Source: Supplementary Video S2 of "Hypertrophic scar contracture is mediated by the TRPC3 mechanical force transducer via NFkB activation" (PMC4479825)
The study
The authors ask how repeated mechanical stretching affects skin fibroblasts and scar contracture, focusing on the ion channel TRPC3. They use human skin and scar samples, human fibroblasts, mouse NIH3T3 fibroblasts made to overexpress TRPC3, and mouse wounds.

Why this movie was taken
It is one of four live calcium recordings of NIH3T3 fibroblasts on a collagen-coated silicon chamber mounted on a cell stretcher under a fluorescence microscope. Cells were loaded with Fluo4-AM (green, brighter when intracellular calcium rises). Both cell types were also sorted for GFP from the retroviral vector, so some green may be GFP. The set includes empty-vector control and TRPC3-overexpressing cells under repetitive stretch (20% strain, 20 cycles per minute), and TRPC3-overexpressing cells stretched once and held. The paper does not say which condition this file shows, and no label is visible in the two frames checked. Single panel; recordings lasted several minutes; frame interval and scale not given; many frames are repeats.

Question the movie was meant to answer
Does green fluorescence in these fibroblasts change during mechanical stretch, and if so how and when?

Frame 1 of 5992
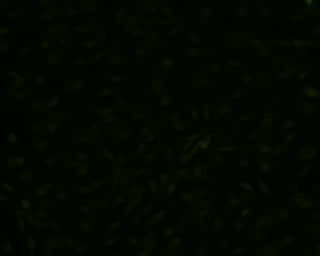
These NIH3T3 fibroblasts are attached through integrins to a collagen-coated silicone sheet, so stretching the sheet pulls on their adhesions, actin cytoskeleton and membrane. Fibroblasts normally hold cytosolic calcium near 100 nM, roughly ten-thousandfold below the outside medium, because pumps in the plasma membrane and ER keep clearing it. Opening even a few cation channels, TRPC3 among them, therefore lets calcium rush in, and ER release can amplify the rise. In fibroblasts, such signals can feed contractility and matrix gene expression, which is why the authors link them to scar contracture. The experiment asks whether stretch opens that route, and whether the response depends on TRPC3 level or on repeated rather than sustained strain; which condition this file shows is unknown.

At this moment the population looks quiet. Scattered cells, some spindle-shaped as spread fibroblasts are, give only faint Fluo4 signal, consistent with low resting calcium. A few cells are brighter, one near the centre of the field and others toward one edge; they could have higher calcium, more dye or more retroviral GFP, and a single frame cannot separate these. GFP should stay steady through calcium changes, so later rises above this baseline will be the informative part. Nothing here shows whether stretching has begun.

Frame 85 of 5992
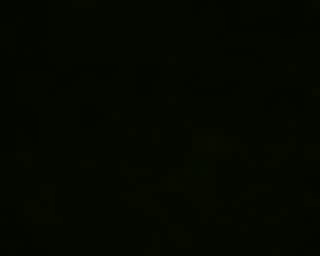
For most of this interval the fibroblasts hold a steady resting state: the same cells stay in place at about the same faint brightness, with no transient standing out, so calcium entry and clearance appear balanced and spontaneous activity is low at this sensitivity. That gives a baseline for later comparison.

By the current frame, cell outlines have dissolved into a dim, even haze across the whole field, including the brighter cells. This is unlikely to be a fall in calcium: resting Fluo4 has little room to dim, each cell would clear calcium on its own schedule, and any GFP would persist. More probably the sheet left the focal plane or moved during exposure, as could happen when the stretcher first pulls and the silicone thins and shifts. If so, load is now reaching the adhesions and membrane, but refocusing or a lost exposure would look similar. Calcium cannot be read cell by cell here; the test is whether the cells return brighter.

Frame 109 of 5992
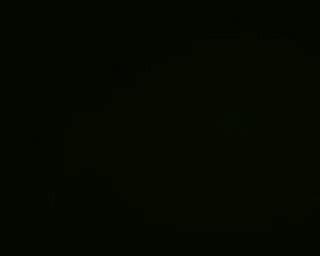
The fibroblasts' calcium state remains unreadable. No cell outline has returned, and the field holds only a very faint, smooth glow that broadens to span the area many cells would occupy. Neither the glow nor the slightly brighter patch within it should be read as a calcium wave. A wave passing between fibroblasts, by gap junctions or released ATP, would light up separate cell bodies in sequence, whereas this glow has no cellular edges and differs from its surroundings by barely more than the recording's smallest brightness step.

The loss of detail now persists across several distinct images, which makes a single smeared exposure less likely and favours a sheet sitting well out of focus, or very weak excitation. If the stretcher has displaced the silicone, the cells' adhesions may already be under load, but nothing here shows strain or channel opening. The quiet baseline therefore still stands as the last usable measure of their calcium.

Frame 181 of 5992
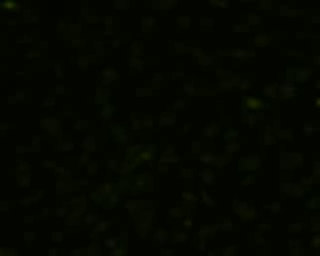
The fibroblasts return as separate cell bodies, and at least one now carries a brighter Fluo4 signal than before the haze. An oval cell that lay near the edge of the field comes back about one and a half times as bright above its surroundings, while the population around it is, if anything, slightly dimmer because focus is not yet fully restored. Poorer focus cannot brighten one cell, and GFP accumulates far too slowly, so a rise in cytosolic calcium during the haze is the likeliest cause. Entry through a stretch-sensitive channel such as TRPC3, ER release or a spontaneous signal could each supply it. No population-wide rise is evident.

The recovery shows that the haze was optical and that the cells stayed attached and kept their dye. They also return shifted together by nearly a fifth of the field's width with their spacing unchanged to within about half a percent. The silicone has therefore carried them along, but it is not holding them at a visibly different strain in this view. A stretch and release during the haze would fit; one episode cannot exclude stage movement and refocusing. The compact bright cell now entering at the field's edge lay outside the earlier view, so its history is unknown.

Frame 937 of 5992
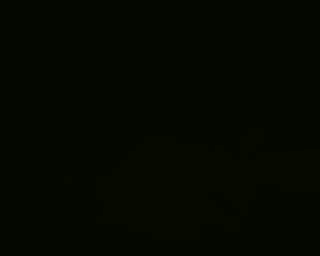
Individual fibroblasts raise their calcium one after another as the sheet goes through repeated cycles of haze and recovery. The cells come back into view five more times in this interval, roughly every 140 frames towards its end, before the present loss. Such a regular rhythm fits repetitive stretch much better than focus drift or repeated manual correction, with the readable views probably falling near one phase of each cycle.

The cells do not answer together. The oval cell brightens a little further and then starts to decline. A broad patch, which may be two touching cells, rises several-fold during the next haze and keeps climbing for a few cycles. A spindle-shaped cell rises at the same time, reaching about four times its starting signal by the end. Two cycles after the patch, the oval cell's lower neighbour flares from almost nothing and then eases. Each change spans several cycles, so these are sustained calcium elevations rather than twitches locked to each stretch. Staggered rises and falls exclude a shared focus or illumination change and are too fast for GFP. The median cell brightens only slightly.

All the clear responders lie on the same side of the field. Local strain, shared signals such as ATP or chance could explain that. The sheet drifts in the first cycles and then settles.

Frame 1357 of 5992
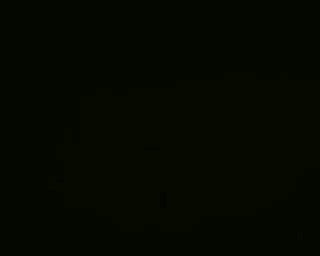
The fibroblasts return to view three more times in this interval, about 140 frames apart, and the responders continue along separate calcium courses. The oval cell, its lower neighbour and the broad patch dim gradually, each losing about a sixth to a quarter of its signal. That fits slow clearance by membrane and ER pumps, reduced entry or some bleaching. The spindle-shaped cell instead goes on rising and becomes the brightest of the readable cells that started dim. Opposite trends in cells in the same field cannot come from focus, excitation or bleaching alone. They suggest each fibroblast sets its own balance between calcium entry and removal.

The rest of the population brightens only slightly, so most cells are still close to rest. The cells return to almost exactly the same place with the same spacing at each recovery, so the sheet has settled and comes back to the same state every cycle. That strengthens the case for repetitive stretch. By the present frame the cells are lost again in the edgeless glow; any calcium change timed to this phase cannot be read.

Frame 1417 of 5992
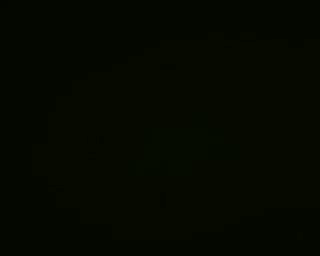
The fibroblasts are in the hidden phase of the cycle and give no readable calcium response: no cell body resolves, and their pooled Fluo4 light stays within about one or two of the smallest recorded brightness steps. The glow first contracts and then widens past its earlier extent, with a marginally brighter patch near the middle of the field. That patch spans the space of many cells and has no cell edges, so it is not a responding fibroblast or a wave front. It probably marks where summed, defocused light just crosses the next brightness step.

A slight rise in calcium across many cells could lift the glow this way, but so could a small change in focus or excitation, and the dip just before it shows that the level wavers without a clear trend. If the cells are being stretched now, a large rise across the whole population is not evident, while entry into single cells, through TRPC3 or any other route, would be hidden.

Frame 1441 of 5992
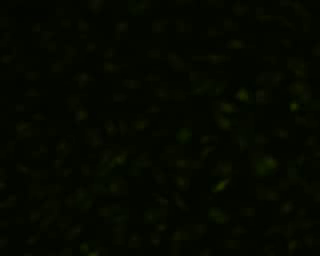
The fibroblasts come back on schedule, about 140 frames after their last return, and another cell has joined the responders. A broad triangular cell above the oval pair is clearly brighter than before this haze even though focus is not yet fully restored and the median cell looks slightly dimmer. A change confined to one cell again points to a calcium rise rather than optics, though which channel or store supplied it is unknown.

The earlier responders can be matched by shape and arrangement. The spindle-shaped cell and the broad patch hold nearly the signal they had before the haze, and the compact cell toward the edge of the field is only a little lower. Their calcium therefore appears to stay raised from one cycle to the next instead of being fully cleared between stretches. The oval cell and its neighbour are lower than before. Most other cells remain dim, so responders are still a minority.

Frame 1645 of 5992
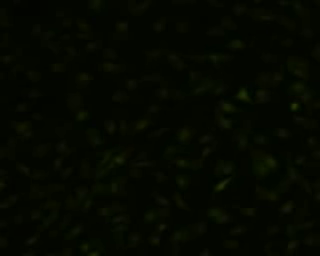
The triangular fibroblast continues to raise its calcium and becomes one of the brightest cells, while the spindle-shaped cell, the broad patch and the compact cell hold nearly steady at their higher level. The general population now begins to lift as well: the median cell is modestly brighter than when the cells were clear earlier in this interval. Better focus contributes to that, since dim and bright cells sharpen together and the spindle cell shows a tapering process, but the total light from the field also increases, which focusing alone would not do. A small calcium rise across many cells is therefore becoming plausible.

Midway the cells blur, shift slightly together and disappear completely into the haze, then return to nearly their former positions with the same spacing. This is another full cycle of the rhythm, and the bright cells come through it bright. Calcium is evidently not pumped back to rest between cycles, so entry may be repeatedly topped up, or clearance may be slow. A cycle-by-cycle spike cannot be excluded because the hidden phase cannot be read.

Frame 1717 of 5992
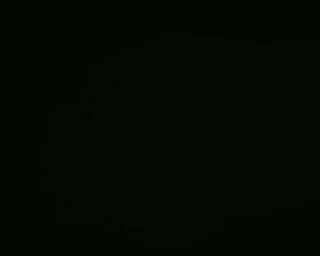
The fibroblasts show no calcium rise as they pass out of view: dim and bright cells fade together, and the triangular cell, spindle-shaped cell, broad patch and compact cell remain among the brightest while their outlines soften. Calcium clearance would proceed at a different rate in each cell and could not remove GFP or resting Fluo4 light, so this shared fading is again optical.

As they fade, the cells also shift the same way by a similar small amount, keeping their spacing. The silicone is therefore probably starting to move as focus is lost, which makes reduced excitation alone less likely. Equal displacement carries cells along without measurably stretching them, so any substantial strain must come later, once they blur beyond recognition.

Only the edgeless glow remains, within a brightness step or two as before. A sudden large rise across the whole population is not evident, but smaller or briefer entry during this phase, through TRPC3 or otherwise, would be hidden.

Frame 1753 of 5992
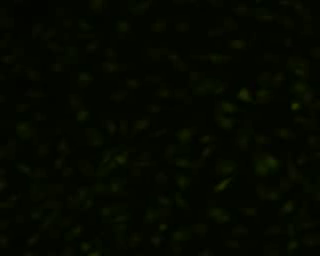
The fibroblasts come through this haze with their calcium pattern little changed. The triangular cell, the spindle-shaped cell, the broad patch and the compact cell return among the brightest, and the median cell keeps the modest gain it had just before. The patch is a little brighter; the triangular and spindle cells are a little dimmer. The oval pair keep sinking toward the brightness of their neighbours. Because several of these cells were dim when first seen and rose at different times, their brightness is best read as raised calcium held across cycles; a fixed difference in dye load or GFP would have been there from the start. The compact cell, first seen already bright, is the exception.

If the sheet was stretched while blurred, it caused no abrupt shared jump in calcium that outlasted the gap. Calcium therefore seems to build gradually over many cycles, with a single cycle adding little to most cells. The return to the same positions after the usual interval again fits repetitive stretch.

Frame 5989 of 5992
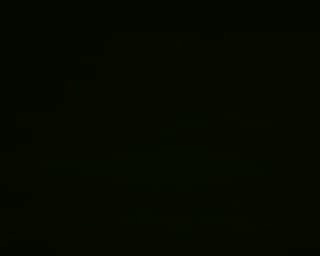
The fibroblasts go on cycling through haze and recovery about twenty more times in this interval, and the response spreads from a few cells to nearly all of them. The median cell's Fluo4 signal climbs steadily over some fifteen cycles to more than twice its starting level, plateaus around frames 3600 to 4400 and then eases. By the plateau about nine in ten of the cells that can be followed from the beginning are distinctly brighter, on every side of the field. Their total light rises, and the glow in the hidden phases rises too, so sharper focus is not the explanation. Bleaching would act the other way.

The early responders run against this trend. The oval cell falls below its neighbours, and the triangular cell, spindle-shaped cell and broad patch sink to roughly the level of the crowd, while the compact cell stays bright. Opposite changes in one field exclude a simple gain in illumination. The early cells may have adapted, lost dye or pumped calcium out more effectively; the late easing of the rest could be clearance, bleaching or the poorer focus seen then.

A much brighter mass drifts in and out at the edge of the field. It moves independently of the attached cells and is probably a detached clump, not a response. The final frame is one more hidden phase, entered from a readable view shortly before, so it says nothing about cell loss.

Calcium thus appears to accumulate over many cycles. That fits repetitive stretch, although TRPC3 as the route cannot be seen here.

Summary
Fibroblasts keep cytosolic calcium low with membrane and ER pumps. Stretch carried through their adhesions can open cation channels, raising calcium and Fluo4 light; TRPC3 has been described as mechanosensitive (PMC8470538). Times are frame numbers because the interval is unknown.

The cells appear in about 34 readable views separated by edgeless haze, recurring roughly every 140 frames between frames 471 and 1441 and more slowly later. This rhythm fits repetitive stretch, with focus lost in part of each cycle. The sheet shifts by about a quarter of the field's width by frame 601, then largely settles.

The cells are steady until frame 71. Single cells then brighten in turn: an oval cell by 171, a broad patch and a spindle cell by 301, the oval cell's neighbour by 471 and a triangular cell most strongly from 1441. The population follows slowly, its median signal rising about 2.4-fold from frame 61 to 4351 before easing. The early responders meanwhile fade. The recording ends in another haze.

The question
Yes, fluorescence changes, in two ways. A few cells flare individually within the first cycles and stay raised for many cycles. Then nearly the whole population brightens gradually: 92% of 100 cells followed from the start are distinctly brighter by frame 4111. Total light rises, haze glow rises and the early responders fall while others climb, so focus or illumination gain alone cannot explain it. A calcium rise is the best reading; GFP is too slow for the flares and would not fall again.

Video S1 shows a similar rhythm without the rise: its median cell goes from 5.9 to 4.4 display units over the recording, against 5.5 to 13.4 at the peak here. Video S3 cycles too, and about half its cells brighten. Video S4 shows one initial haze, then continuous readable cells that gradually dim, as a held stretch might. This file therefore best fits TRPC3-overexpressing cells under repetitive stretch, with S1 the likely control. That is inferred, not labelled. Stretch itself and calcium within the hidden phase are not seen.

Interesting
First, the response builds over many cycles instead of jumping at the first stretch. Entry may outpace the pumps a little each cycle, or stretch may act through a slower messenger. TRPC3 can be opened by diacylglycerol from phospholipase C as well as by stretch, and stretched cardiomyocytes release ATP and UDP (PMC5171702). I am fairly confident of the build-up, less of its cause. Calcium-free medium, a TRPC3 blocker, apyrase and stopping the stretcher midway would separate these.

Second, the earliest responders are clustered on one side and end up dim, the oval cell below its neighbours. They may have more channel or higher local strain, then adapt, clear calcium or lose dye. With so few cells the clustering is only suggestive. A ratiometric dye, a TRPC3 tag and strain mapping would test this.

Third, compared readable views share the same spacing to within about half a percent, despite a 20% stretch in the protocol. They probably sample one, perhaps relaxed, phase. What is measured is then calcium left over between stretches, and larger peaks may be hidden. Focus tracking with a logged stretch phase would show them.

